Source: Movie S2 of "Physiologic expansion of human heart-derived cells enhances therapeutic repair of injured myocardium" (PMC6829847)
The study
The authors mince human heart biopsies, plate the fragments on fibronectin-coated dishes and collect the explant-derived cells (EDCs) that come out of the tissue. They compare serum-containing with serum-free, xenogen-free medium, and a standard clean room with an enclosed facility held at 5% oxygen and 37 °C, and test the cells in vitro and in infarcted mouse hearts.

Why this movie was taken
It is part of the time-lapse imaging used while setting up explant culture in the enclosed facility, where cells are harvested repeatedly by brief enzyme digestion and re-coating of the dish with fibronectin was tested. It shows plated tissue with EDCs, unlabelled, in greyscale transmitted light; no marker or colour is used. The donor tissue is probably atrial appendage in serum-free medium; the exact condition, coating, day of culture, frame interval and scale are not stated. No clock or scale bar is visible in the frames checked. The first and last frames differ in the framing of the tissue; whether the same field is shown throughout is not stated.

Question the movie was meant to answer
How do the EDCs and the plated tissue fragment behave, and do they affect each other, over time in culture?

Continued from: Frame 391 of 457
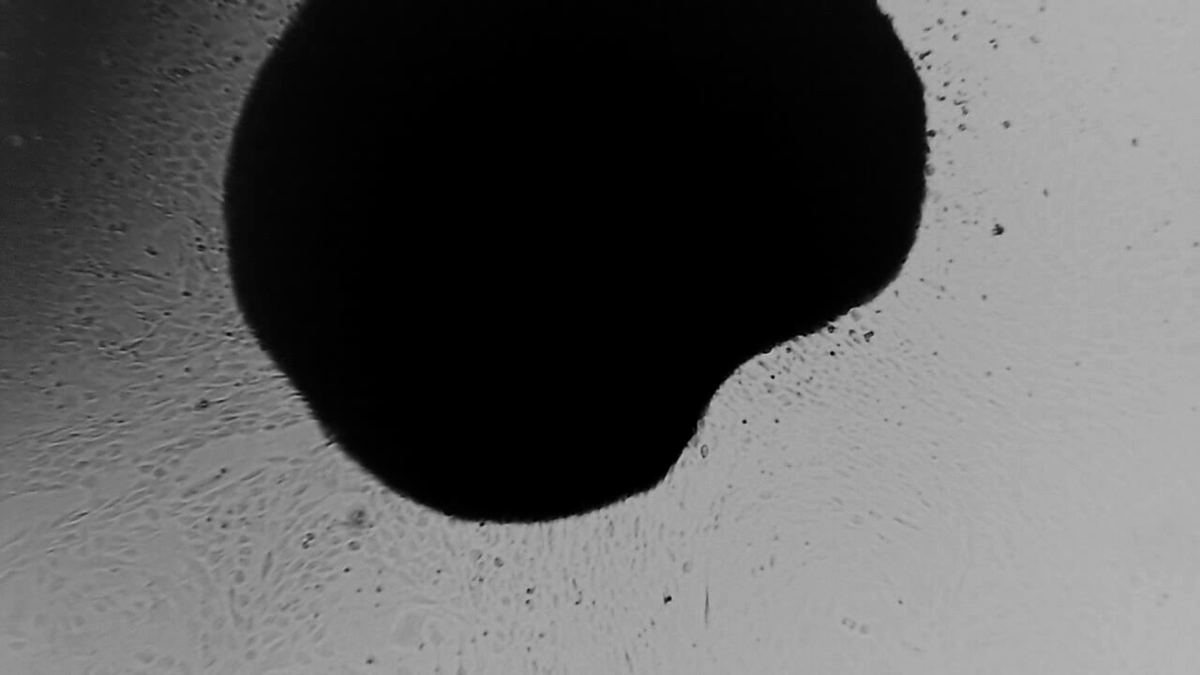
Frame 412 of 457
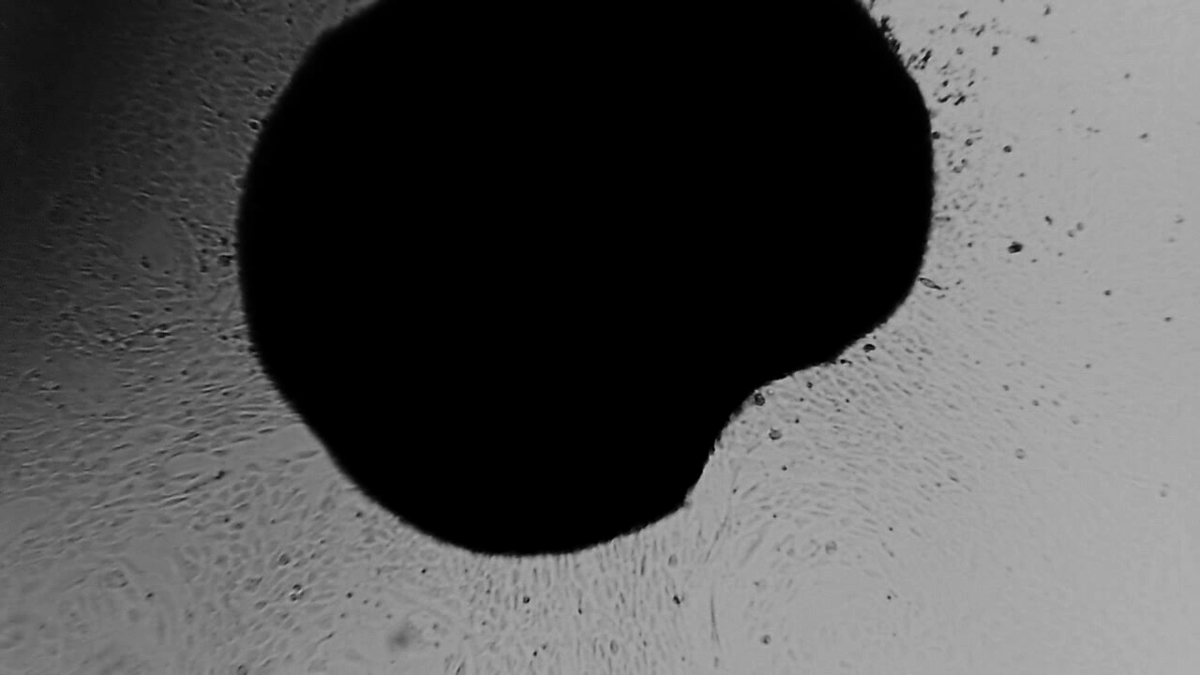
The fragment keeps riding over its outgrowth but slows toward the end. Lobe and notch advance together at almost constant tissue width, while a dark body and a thin cell in the sheet ahead of the lobe shift far less, so most of the advance is real. One dark body beyond the notch-side flank moves about half as far as the tissue, so it is a poor landmark. At the rear, the narrowing end of the fragment draws inward and cells are visible close behind it, consistent with a layer continuing under the tissue.

The lobe's notch-facing corner sharpens, with aligned cells radiating from it. They may be pulling there, though being overridden could also align them.

Division continues right beside the tissue: at the notch edge a rounded cell becomes a touching pair in the same spot, and a separate round pair in the sheet soon blends into flat neighbours. Being overridden therefore does not visibly stop nearby EDCs from dividing.

The blurred body still outruns the tissue, fitting loose material rather than an attached cell.

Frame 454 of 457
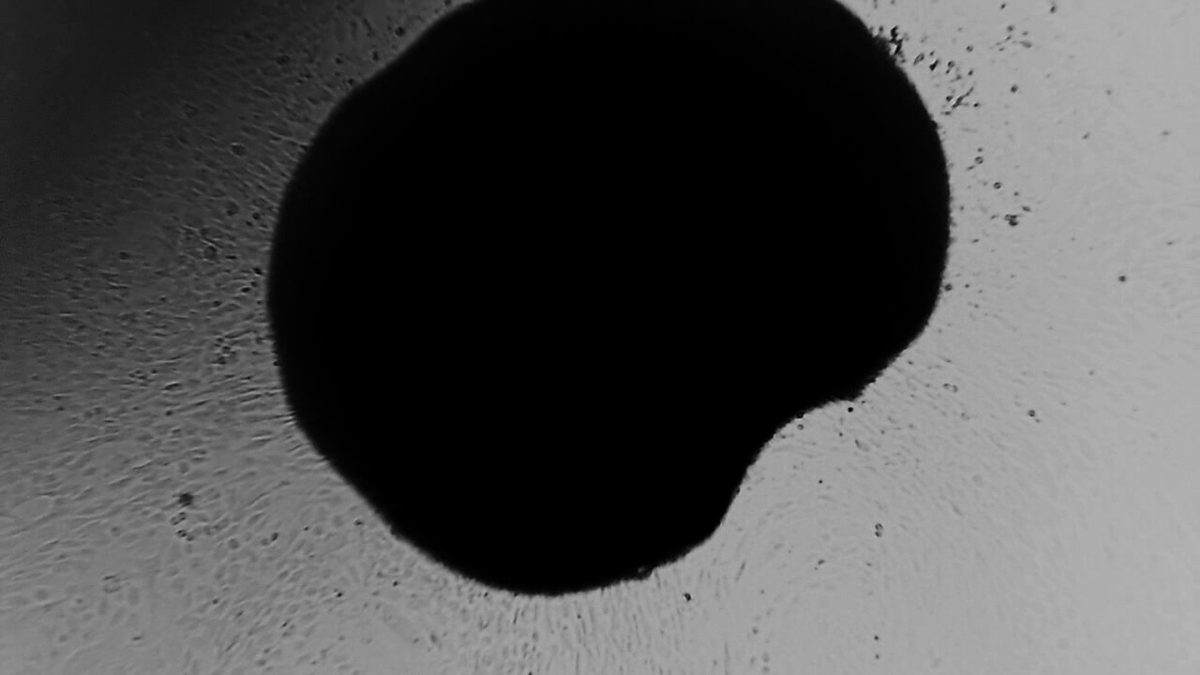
The fragment is still riding over its outgrowth, but at less than half its earlier pace, and its path now slants toward the notch side. Its bed of EDCs stays in place. Lobe and notch advance together, while a small dark body in the sheet below the notch barely moves midway through. A body beyond the notch-side flank ends up shifted the opposite way, so view drift cannot explain the advance. Behind the withdrawing opposite flank, aligned cells lie right up to the tissue on newly uncovered dish, supporting a continuous layer beneath it.

The lobe's sharp corner becomes rounder, and its radiating cells are mostly covered or indistinct. That weakens my suggestion that they pull there; hidden cells or loosened attachment remain candidates. The slowing could mean weaker traction, firmer attachment or a fragment now surrounded by cells; the movie does not say which. Curved EDC streams below the notch persist without buckling, and a cell within them rounds up and splits into a pair.

Round bodies gather along the notch, then mostly vanish as tissue arrives, probably covered or dislodged. A blurred clump appears on the notch edge, disappears, returns farther along the lobe and is gone by the end, more like loose material above the sheet than a budding outgrowth. Late fading of the sheet again follows contrast, not demonstrable loss.

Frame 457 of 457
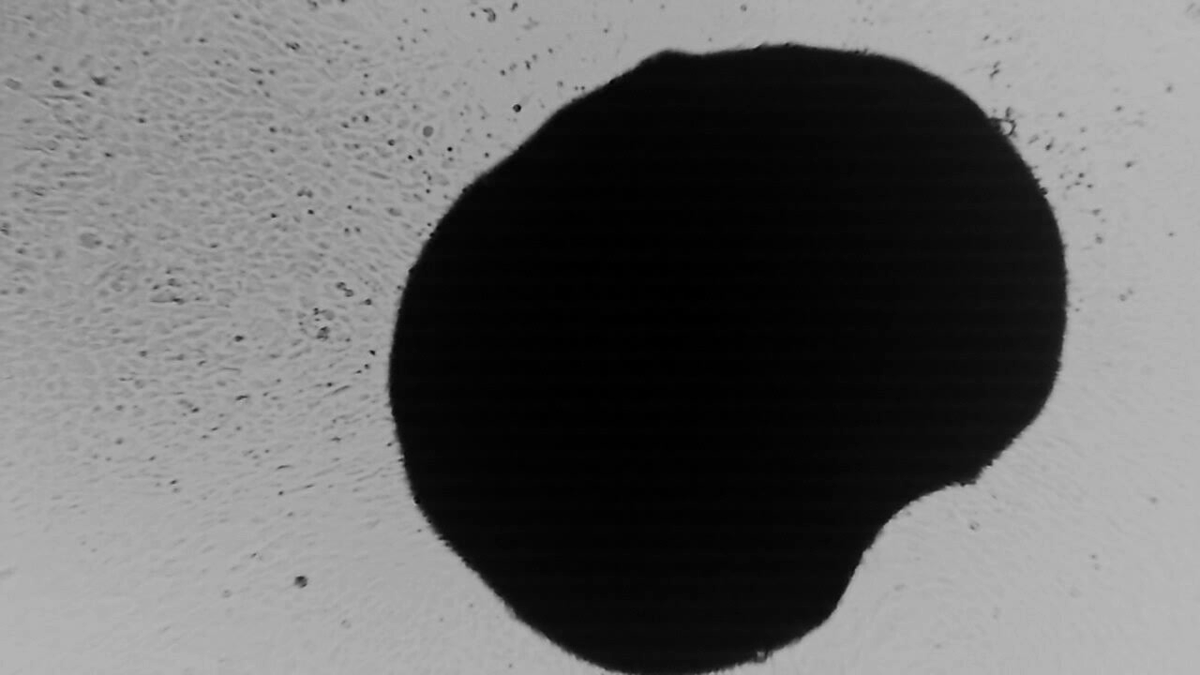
The fragment and its outgrowth did not visibly move relative to each other in these last frames. The tissue, the dark bodies beyond both flanks, a dark body in the sheet beside the lobe and an oval body below the notch are all displaced together by nearly the same amount, so the view or dish was shifted. This is not a sudden pull by EDCs or release of the tissue.

The repositioned view shows nearly the whole fragment as a rounded, compact body, with EDCs continuing around its far end. Its longest dimension is at least 13% shorter than the stretch of tissue already in view at frame 1, so the fragment has become more compact or has tipped; sliding and turning in the plane of the dish cannot do this. Beside the flank away from the notch, cells lie close together in a nearly continuous layer, more aligned near the tissue and shorter farther out, so the earlier fading there was indeed not cell loss. The sheet below the notch is now faint, and its round pair is no longer seen, but contrast changed too, so detachment cannot be concluded.

Over the movie, tissue seeded a spreading layer and later slid across it; whether EDC traction drove that slide remains unproven.

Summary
A human heart fragment acts as a source of stromal cells, and the explant-derived cells (EDCs) it sheds crawl, align and divide into a layer around it. No clock is shown, so times are frame numbers. At frame 1, outgrowth is already established, with a dense fan of spindle-shaped EDCs at the tissue's notch and scattered cells beyond. By frames 61–118 the cells form a broader sheet with curving streams, while the fragment shifts sideways toward the fan and narrows. Its slide nearly stops by frame 232, when two slits below the notch merge into an oval clearing; the layer mostly closes it before frame 289. The fragment then advances onto its own outgrowth, speeding up to about frame 328, holding a steady pace to about 400 and continuing at less than half that pace to 454. The EDCs ahead stay flat and aligned, and cells lie close behind the tissue, consistent with a layer continuing beneath it. The joint displacement by frame 457 is a shift of view, not biology.

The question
The movie answers this partly. It clearly shows EDCs spreading and aligning (frames 1, 118 and 289), EDCs dividing (followed from rounding to two flat cells, for example by frame 118 and by frame 232), and the fragment moving as a body over the layer (289 to 454) while the layer itself hardly shifts. The tissue affects the cells: they are densest and radially aligned beside it, consistent with its being their source, and it later covers them without visibly ploughing them up or stopping division nearby. The reverse influence is unproven. Traction by EDCs is plausible, but the notch cords kinked and broke up during the advance (289–328), and loosened attachment or fluid movement could also shift the tissue. In the companion movie without fibronectin re-coating, a different fragment has sparser outgrowth and moves much less. That fits a link between outgrowth and tissue movement, but one unmatched fragment cannot test it. Without a scale or stated interval, neither force nor true speed can be judged.

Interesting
1. The fragment changes direction, from sideways to onto its outgrowth, and rides over an intact layer. It also ends at least 13% shorter than the stretch of tissue visible at frame 1, with most of the narrowing done by frame 118, so it compacts or tips as well as slides. EDCs hidden beneath may carry it. I am confident of the movement, not the cause. Traction force microscopy with a tracked fragment, with and without blebbistatin, could test this; inert beads of similar size would control for passive drift.

2. The clearing below the notch opens when the cord between two slits gives way, and closes again (frames 232–289), while a smooth-edged strip beside the fan persists much longer. Local retraction under tension could explain both; in smooth-muscle sheets, contraction alone can open holes (PMC10008632). I am moderately confident of this reading. Laser-cutting the bordering cells and measuring recoil would test for tension; patterned fibronectin would test for poor adhesion instead.

3. Many brief round bodies in the sheet are dividing cells: they round up, become touching pairs and flatten into two neighbours within a few images. I am confident of this. The round bodies that gather at the notch and mostly vanish as tissue arrives are less certain; they could be dividing, dying or loosely attached EDCs. Live nuclear labelling with a caspase reporter, plus gentle washing, would separate these.

